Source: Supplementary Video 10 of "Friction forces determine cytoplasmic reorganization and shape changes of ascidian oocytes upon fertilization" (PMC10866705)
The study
The authors image oocytes of the ascidian Phallusia mammillata, with their chorion removed, before and after fertilization. They ask how the actomyosin cortex and the myoplasm, a mitochondria-rich layer beneath the cortex, contribute to cell shape, including the contraction pole, a protuberance that forms at the vegetal pole after fertilization.

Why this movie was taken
It is a perturbation experiment. One unfertilized oocyte was placed in 1 µM ionomycin, used to raise intracellular calcium, immediately before imaging; no sperm is added. Left panel, green: actin (Utrophin-Venus, from injected mRNA), sum intensity projection. Right panel, blue: myoplasm (MitoTracker Deep Red), central confocal section of the same oocyte. In unfertilized oocytes the compact myoplasm layer lies along the vegetal cortex, with dispersed clusters in the animal half; the poles are not labelled. Live confocal, one frame every 16 s, 151 frames, printed clock 00:00 to 40:00 (min:s). Scale bar 30 µm.

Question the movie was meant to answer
During ionomycin treatment without fertilization, do the distribution of actin, the shape of the myoplasm layer and the outline of the oocyte change, and if so where, when and for how long?

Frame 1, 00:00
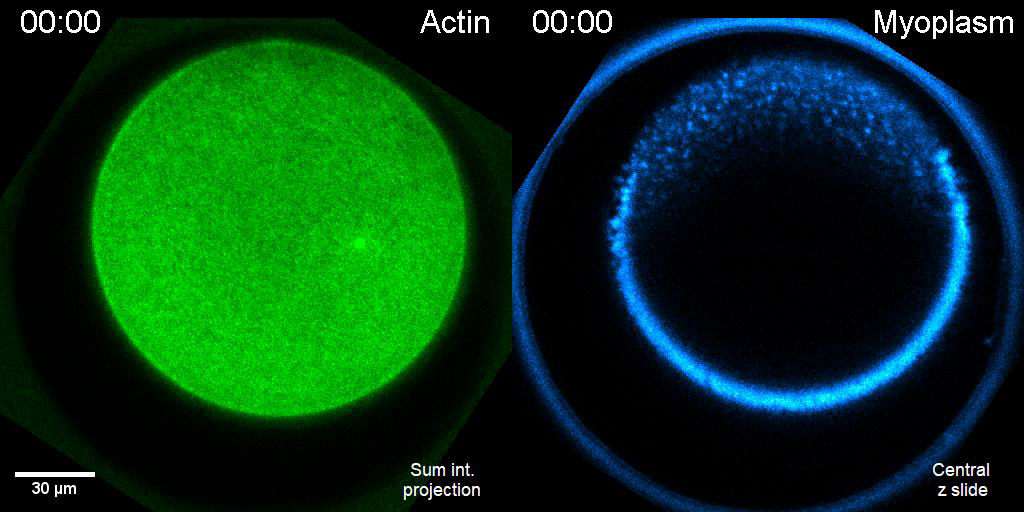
The oocyte is still in its unfertilized state: a near-perfect sphere about 143 µm across, with no protuberance or flattening, as expected of a cell whose cortical tension is roughly even all round. Ascidian oocytes wait arrested in metaphase of meiosis I. In other work, fertilization triggers an actin contraction toward the vegetal pole that concentrates the myoplasm there [PMC8884010], and the contraction pole then forms. Ionomycin is used to raise calcium without sperm, so the experiment asks how much of this sequence calcium alone can start, without the sperm's entry site or centrosome.

Utrophin-Venus reports F-actin over the whole oocyte, about 20% brighter over the vegetal third than the animal third, with no cap edge. A small actin patch, roughly 10–15 µm wide, sits on the rim at the animal pole; this study's other unfertilized oocytes carry a similar patch, probably over the meiotic spindle. A separate bright focus nearer the equator cannot be identified. MitoTracker shows the mitochondria packed into a smooth, continuous layer several micrometres thick along the vegetal cortex, giving way near the equator to scattered clusters in the animal half. The layer follows the round cortex without buckles, so this frame is the baseline for the ionomycin response.

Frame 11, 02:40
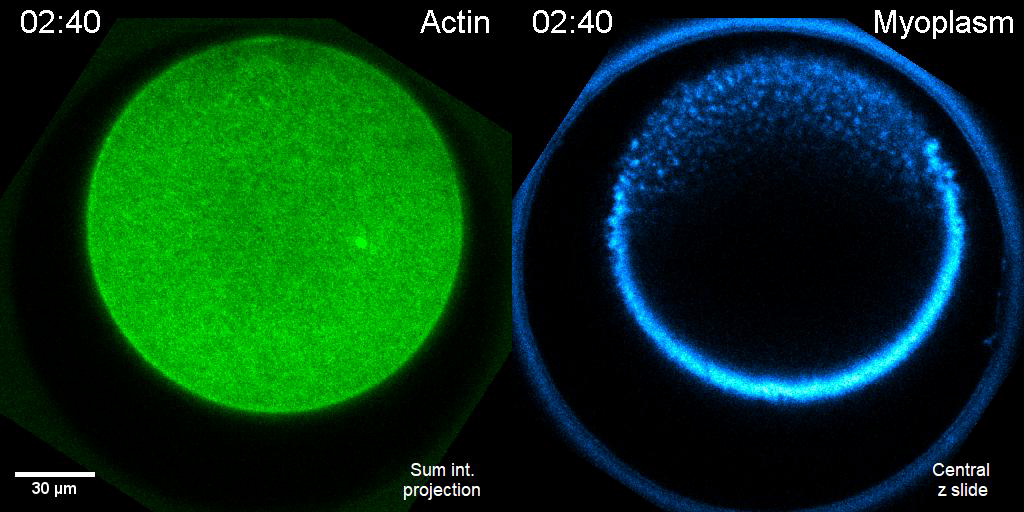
The oocyte has not yet contracted: 160 s into ionomycin it is still a smooth sphere with no flattening and no vegetal bulge. Utrophin-Venus still reports F-actin spread across the whole cell, with no convincing cap or depleted animal region, and the single actin focus has stayed in place. If calcium has already risen, which this movie does not measure, it has not yet produced visible cortical flow.

The myoplasm also remains an unbuckled layer against the vegetal cortex. Its upper edges have not retreated vegetally, as they would if a contracting cortex were dragging them. The MitoTracker signal in the layer has become gradually and modestly brighter. Raised calcium can stimulate respiration in ascidian mitochondria and could increase dye uptake, but continued dye loading or a small change in focal plane would explain it equally well. The brightening therefore cannot be read as compaction. This quiet interval probably reflects ionomycin entry and the delay between calcium rise and actomyosin activation.

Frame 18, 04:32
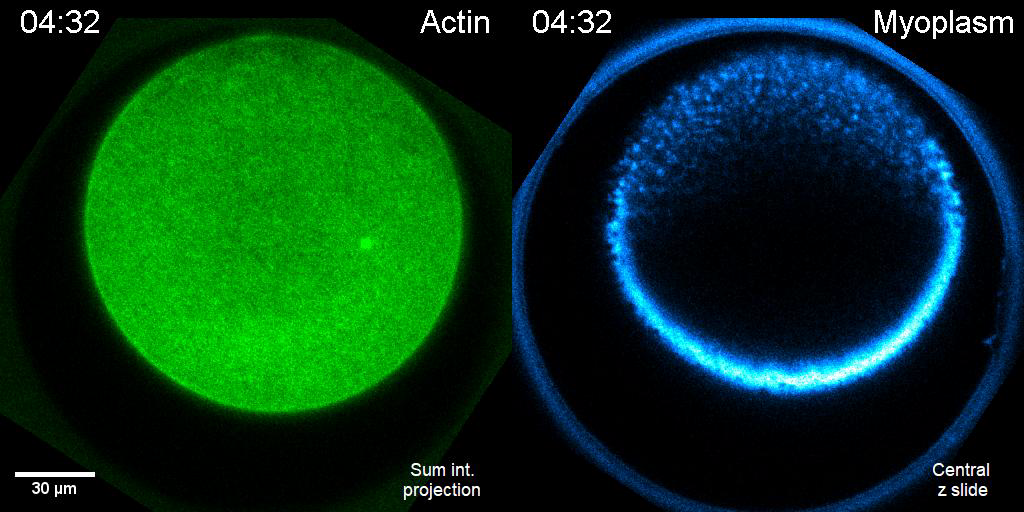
The cortex has probably begun to polarise toward the vegetal pole, which would mean ionomycin can start this step without sperm. From about 04:00 Utrophin-Venus is modestly but persistently brighter over the vegetal part of the oocyte, while the animal half looks slightly dimmer. Actomyosin flow would produce this pattern, though local actin assembly could contribute, and myosin is not imaged.

The myoplasm is consistent with being pulled the same way. Its layer thickens and brightens most near the vegetal pole, while its upper flanks, especially the one that reached furthest animally, break into clusters. Rising MitoTracker signal alone would not explain that uneven change, although some of the brightening may still be dye.

The layer's vegetal side has also flattened and shifted a few micrometres inward, while the projected actin outline stays round. A slight vegetal flattening or tilt out of the central plane could explain this. There is still no folding and no contraction pole, so any contraction is at an early stage.

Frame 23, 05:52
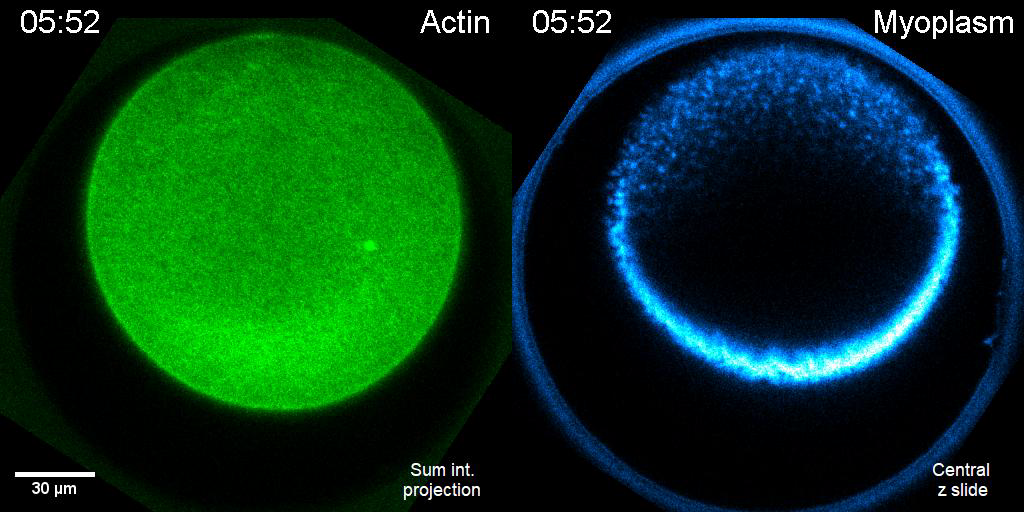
The oocyte's cortex is now polarising more clearly toward the vegetal pole, which strengthens the earlier reading that ionomycin can start this step without sperm. Utrophin-Venus has sharpened from a faint vegetal gradient into a broad actin-rich cap, most distinct from about 05:36, while the animal half is dimmer. This opposite change favours cortical flow over vegetal actin assembly alone, although no moving cortical landmark demonstrates flow.

The myoplasm shows its first sign of buckling. From about 05:20, the inner face of its thickest, most vegetal part becomes irregular, with ridges a few micrometres apart that persist to 05:52, while the flanks stay smoother. Compression of the mitochondrial layer by a shortening cortex would probably cause this; dye loading would not roughen the layer.

The layer's vegetal side has moved inward by another 2–3 µm, but the actin outline remains almost round with no contraction pole. Internal reorganisation is therefore ahead of any marked change in cell shape.

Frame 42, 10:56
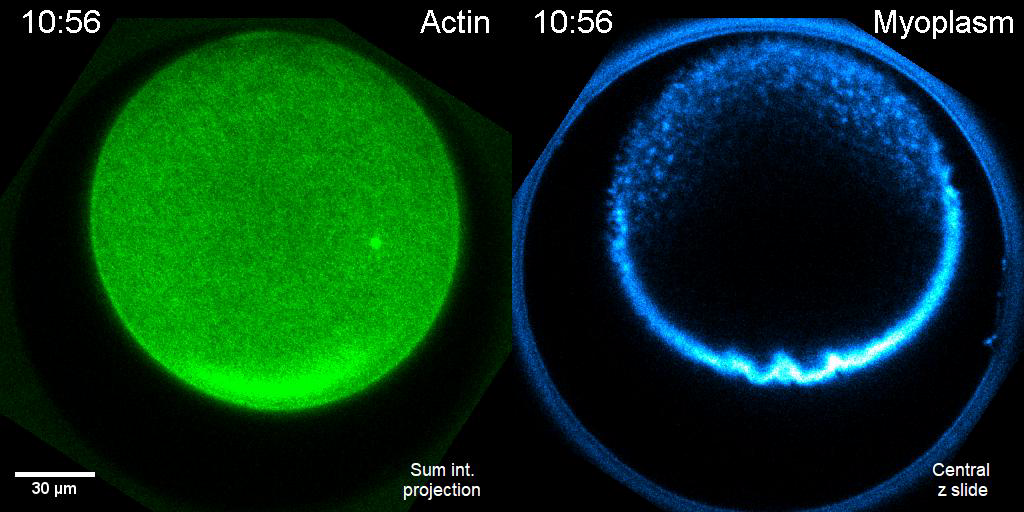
The unfertilized oocyte is now gathering F-actin into a compact vegetal cap while its myoplasm buckles, so raised calcium probably suffices for both without sperm. The animal edge of the cap retreats steadily toward the vegetal pole as the Utrophin-Venus signal intensifies into a narrow crescent. Mitochondrial clusters beneath both flanks drift vegetally too, by about 5 µm on one side and 2 µm on the other, so the layer itself is moving; this supports contraction and flow better than local actin assembly alone. The bright actin focus is not carried vegetally over the interval as a whole, so it may lie outside the flowing cortex.

The fine ridges in the myoplasm coarsen, with a central fold distinct by about 07:28 and three folds by 08:32. These then sharpen, roughly 20 µm apart. The layer's outer face also bends under the central fold, so the mitochondrial layer is buckling as a sheet, probably an elastic response to cortical compression. Its flanks thin but stay smooth, placing the greatest compression beneath the actin cap.

The oocyte narrows by about 3 µm, and the layer's inward shift has stopped. No contraction pole has formed, so buckling precedes any clear protrusion.

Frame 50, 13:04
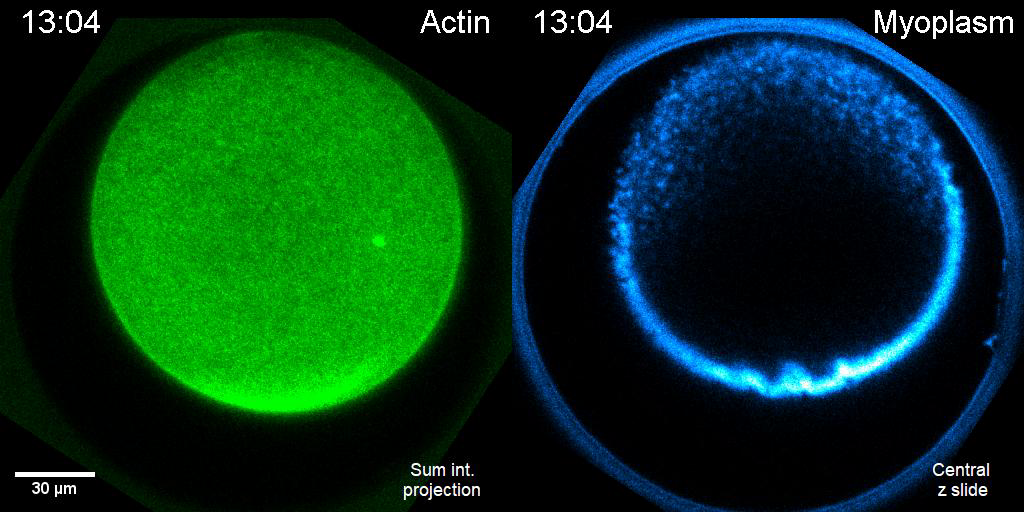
The unfertilized oocyte appears to be holding its vegetal contraction rather than advancing to a contraction pole. The Utrophin-Venus cap moves from just inside the outline onto the vegetal rim and looks thinner, but its side-to-side span barely narrows. Over the same two minutes, the myoplasm's vegetal side moves outward by 4–5 µm, while the actin outline there moves only about 1 µm. A slight roll that brings the vegetal pole into the central plane would explain all of this, so the cap's earlier retreat may also have been partly tilt rather than flow alone. Further cap contraction remains possible.

The myoplasm keeps the same three folds at nearly the same spacing, only slightly softer, so compression probably persists without choosing a new wavelength. Utrophin-Venus brightens modestly over the rest of the oocyte, lowering the cap's contrast. This could be early actin redistribution or more reporter, and does not yet show relaxation. The oocyte stays round.

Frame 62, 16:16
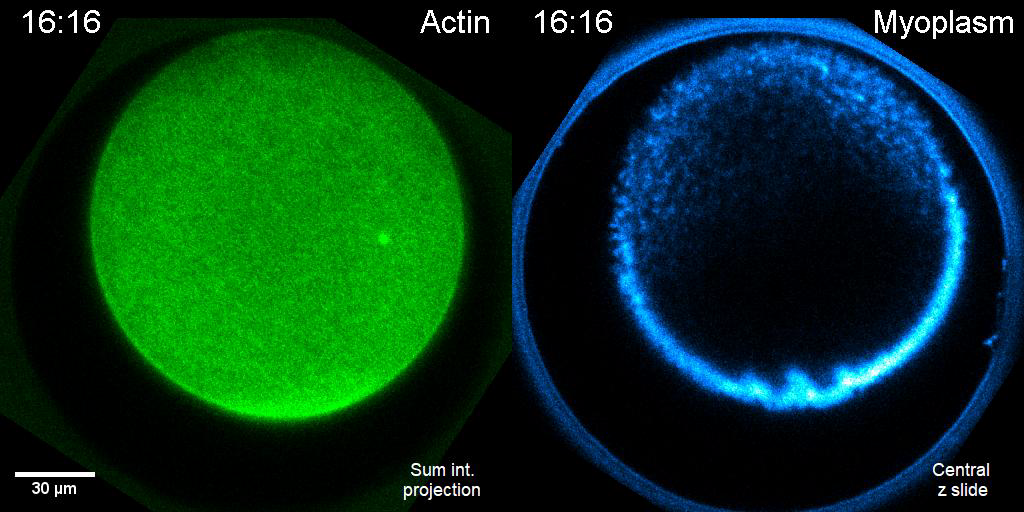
The unfertilized oocyte's vegetal contraction continues slowly. The Utrophin-Venus cap stays at the vegetal pole, slightly less bright than at 13:04 but with most of its contrast against the rest of the rim. Continued roll of the cap into profile could still contribute to its thinness.

The myoplasm keeps its three inward folds, and they creep about 2 µm closer together while the central one grows a little taller, so the sheet is probably still being shortened. Its outer face changes differently: the notch beneath the central fold gradually fills until the layer's vegetal border is almost a smooth curve, as if mitochondria were settling back against the cortex while the inner ridges persist.

The layer's vegetal side moves outward by another 4–5 µm and the actin outline by about 2–3 µm, while the animal end stays put and width changes by only about 1 µm. The cell is therefore beginning to lengthen, to about 4% longer than wide, although tilt contributes, since the actin focus also shifts by about 3 µm. There is still no distinct contraction pole.

At the animal pole, the rim patch of actin present since the start is lost between about 14:10 and 16:16, through dispersal, stretching of the animal cortex or roll out of profile.

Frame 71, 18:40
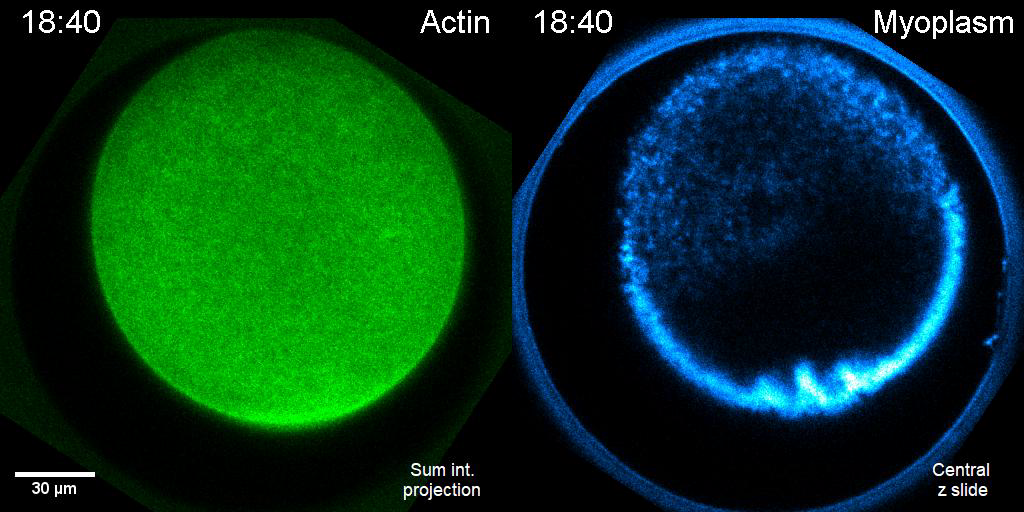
The unfertilized oocyte keeps compressing its buckled myoplasm, and the inner folds have sharpened. The three folds move 1–2 µm closer together, the central one stands taller and narrower and the outer face stays smooth, so mitochondria are probably still being squeezed laterally beneath the thin Utrophin-Venus cap, which itself changes little.

In the animal half, mitochondrial clusters now occupy deeper cytoplasm. Their signal near the oocyte's centre rises steadily from about 16:00–17:04, mainly from one flank, where the continuous layer's upper edge also retreats vegetally by about 7 µm. Cortical flow with an internal return flow could do this, but so could a shift of the optical section toward clusters near the surface.

The actin focus stays bright until about 18:08, then fades within half a minute or so to a barely visible trace by 18:40, probably through disassembly or dispersal, unless it left the imaged depth. The vegetal outline advances by about 3 µm while width hardly changes, so the cell is now about 6% longer than wide: mild elongation, but no distinct contraction pole.

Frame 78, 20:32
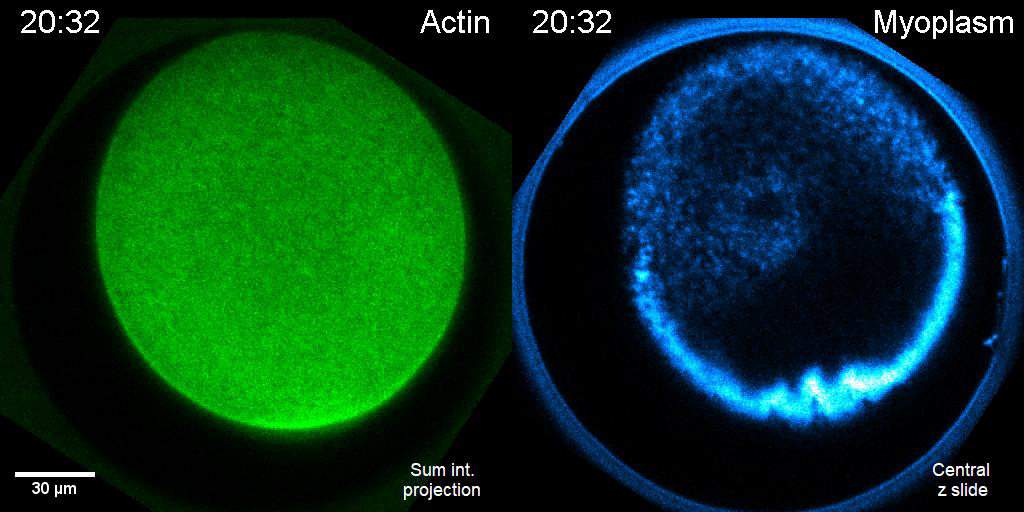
The unfertilized oocyte still draws myoplasm toward the vegetal pole, mainly along one flank. There the layer's upper part retreats by about 6 µm, and the nearest fold moves a similar distance toward the vegetal pole. The fold farthest from it and the opposite upper edge barely move, so simple rotation does not explain this; a slight tilt may contribute.

The three folds therefore keep closing up, to roughly 11–14 µm apart, while the troughs between them fill and the layer thickens. Mitochondria are probably piling up as the buckled sheet is compressed further. The Utrophin-Venus cap remains a thin vegetal crescent. The retreating flank moves inward by about 2 µm, the vegetal end advances by about 2 µm and tapers slightly, and the cell reaches about 9% longer than wide, still without a distinct contraction pole.

Deeper mitochondria grow denser near the oocyte's centre, around a persistent MitoTracker-poor zone roughly 10 µm wide. Return flow or cytoskeletal transport could collect them there; whatever excludes them is unlabelled.

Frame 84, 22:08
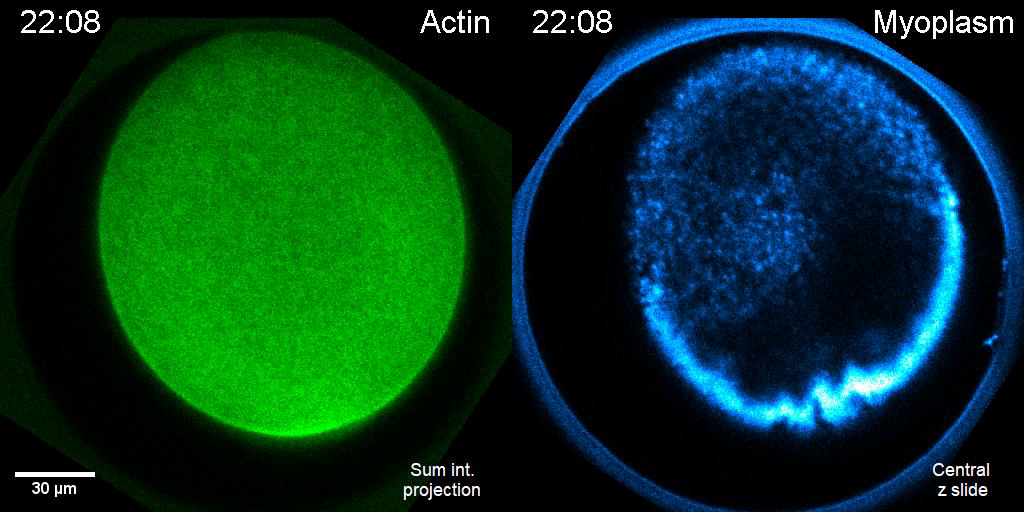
The unfertilized oocyte is still contracting toward its vegetal pole, and its outline goes on changing with the cortex. The same flank leads: its upper myoplasm edge retreats another 6–8 µm and bends inward, while the opposite edge barely moves. The vegetal end advances about 2 µm, the animal end stays put and the oocyte narrows by about 1 µm. The cell is now egg-shaped, about 10% longer than wide, probably as cortical tension redistributes a fixed volume, but there is still no distinct contraction pole. The Utrophin-Venus cap stays a thin vegetal crescent.

The myoplasm refolds: the troughs that were filling at 20:32 reopen and a cleft cuts into the outer face near the central fold. The layer becomes a zigzag, with both faces bending together, which favours continued sheet buckling over simple piling up. Faint MitoTracker haze along the inner face of both flanks could be folds just outside the section, or mitochondria leaving the layer.

Deeper mitochondria look coarser, and the MitoTracker-poor zone shrinks to about 5 µm; clustering, infilling or a focal shift could explain this.

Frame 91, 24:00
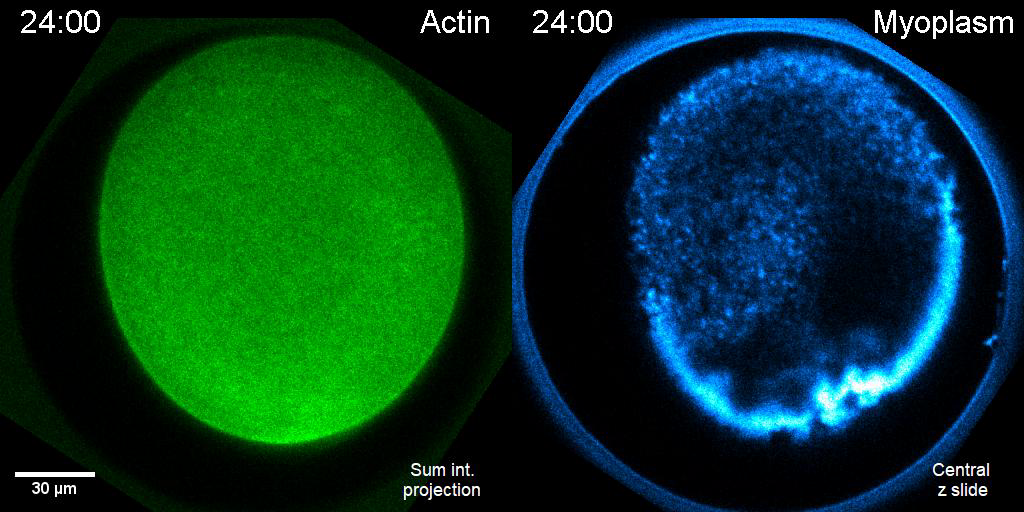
The unfertilized oocyte is keeping its myoplasm compressed while the folding becomes more uneven. On the side away from the leading flank, the central and far folds crowd into a dense, crumpled mass beside a persistent outer cleft, while the fold across the cleft flattens. On the leading flank itself a new inward shoulder begins to form, and the layer above it still retreats vegetally by about 4 µm, more slowly than before; the opposite upper edge thins into clusters without moving. Cortical compression is therefore probably being taken up locally. MitoTracker haze grows inward from both flanks of the buckled region, reaching about 12–15 µm into the cytoplasm. It is smooth, unlike the granular dispersed mitochondria, which favours neighbouring out-of-section folds over mitochondria leaving the layer.

The Utrophin-Venus rim crescent keeps its brightness and contrast, so the actin cap is being maintained. The vegetal end advances about 2 µm while the animal end stays almost still and the cell narrows slightly, so this is real elongation: the oocyte is about 12% longer than wide, without a contraction pole.

Deeper mitochondria spread several micrometres vegetally along the leading flank, and their cleared zone is almost filled.

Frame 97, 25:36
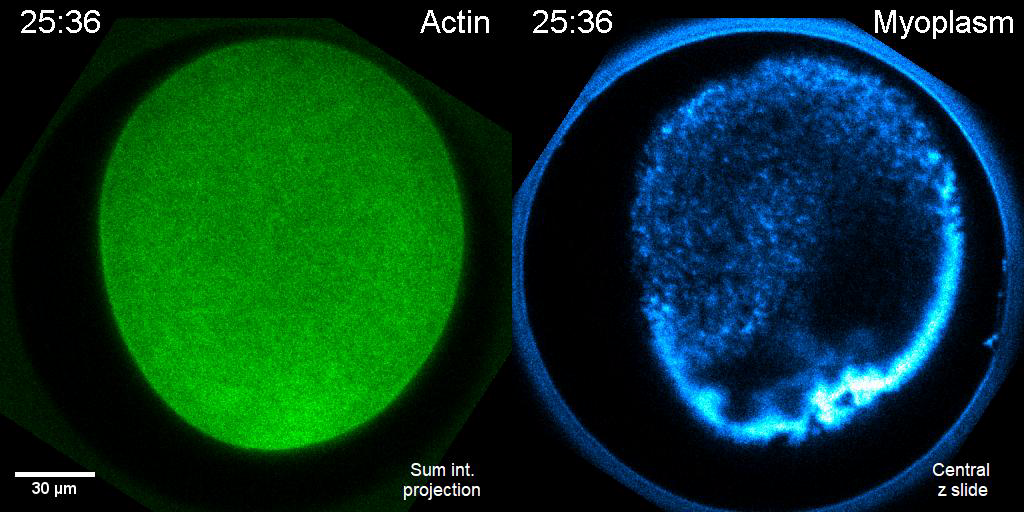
The unfertilized oocyte is still contracting vegetally, and the compression now also shows on the flank that has led. There the new shoulder of the myoplasm thickens and brightens step by step into a distinct inward fold, while the layer above it retreats only another 2–3 µm, nearly stopping. The cell outline beside the shoulder straightens, so the vegetal end tapers slightly toward that side. Local cortical shortening probably drives both. The crumpled folds and outer cleft on the other side persist, and the upper edge there hardly moves.

Utrophin-Venus changes from a thin rim crescent to a broader, patchy vegetal area just inside the outline. The cap may be reorganizing, although a slight roll bringing it more face-on could look the same. The vegetal end advances about 2 µm and the animal end follows by about 1–1.5 µm, so the cell is close to its greatest length, about 13% longer than wide, with no distinct contraction pole.

In the animal half, a step appears from about 25:00 in the border of the dispersed mitochondria, which draw 3–6 µm away from the cortex on one side of it. Deeper mitochondria lose their dense central cluster and spread more evenly, by dispersal or a focal shift.

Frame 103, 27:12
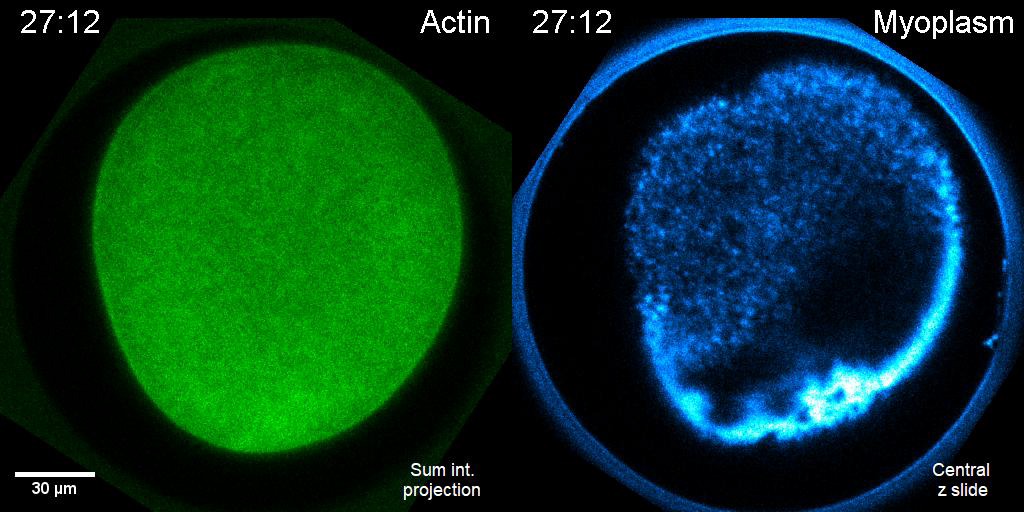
The unfertilized oocyte is moving from a simple egg shape toward a pear shape: its vegetal end tapers toward the leading flank, and the outline beside it straightens further. The animal half bulges about 2–3 µm outward on that same side, mostly in the last 30 s, while the animal end retreats about 2 µm. The oocyte is therefore no longer elongating; cortical tension at the vegetal end is probably pushing cytoplasm into the wider half. There is still no distinct contraction pole. The Utrophin-Venus patch remains vegetal but loses contrast against the rest of the rim, so strengthening is not supported.

The myoplasm stays compressed. The crumpled mass away from the leading flank thickens, the leading flank's shoulder persists, and the low fold between them becomes more distinct as the outer cleft shallows. The leading flank has stopped retreating.

In the animal half, dispersed mitochondria withdraw further on one side of the step, deepening it. They now lie roughly 15 µm inside the projected actin outline there, through either local exclusion or a cortical dent in the central section. The step lies close to where the animal-pole actin patch was last seen, allowing for cortical drift. Resumed meiosis could cause this, but no spindle is labelled and no polar body is seen.

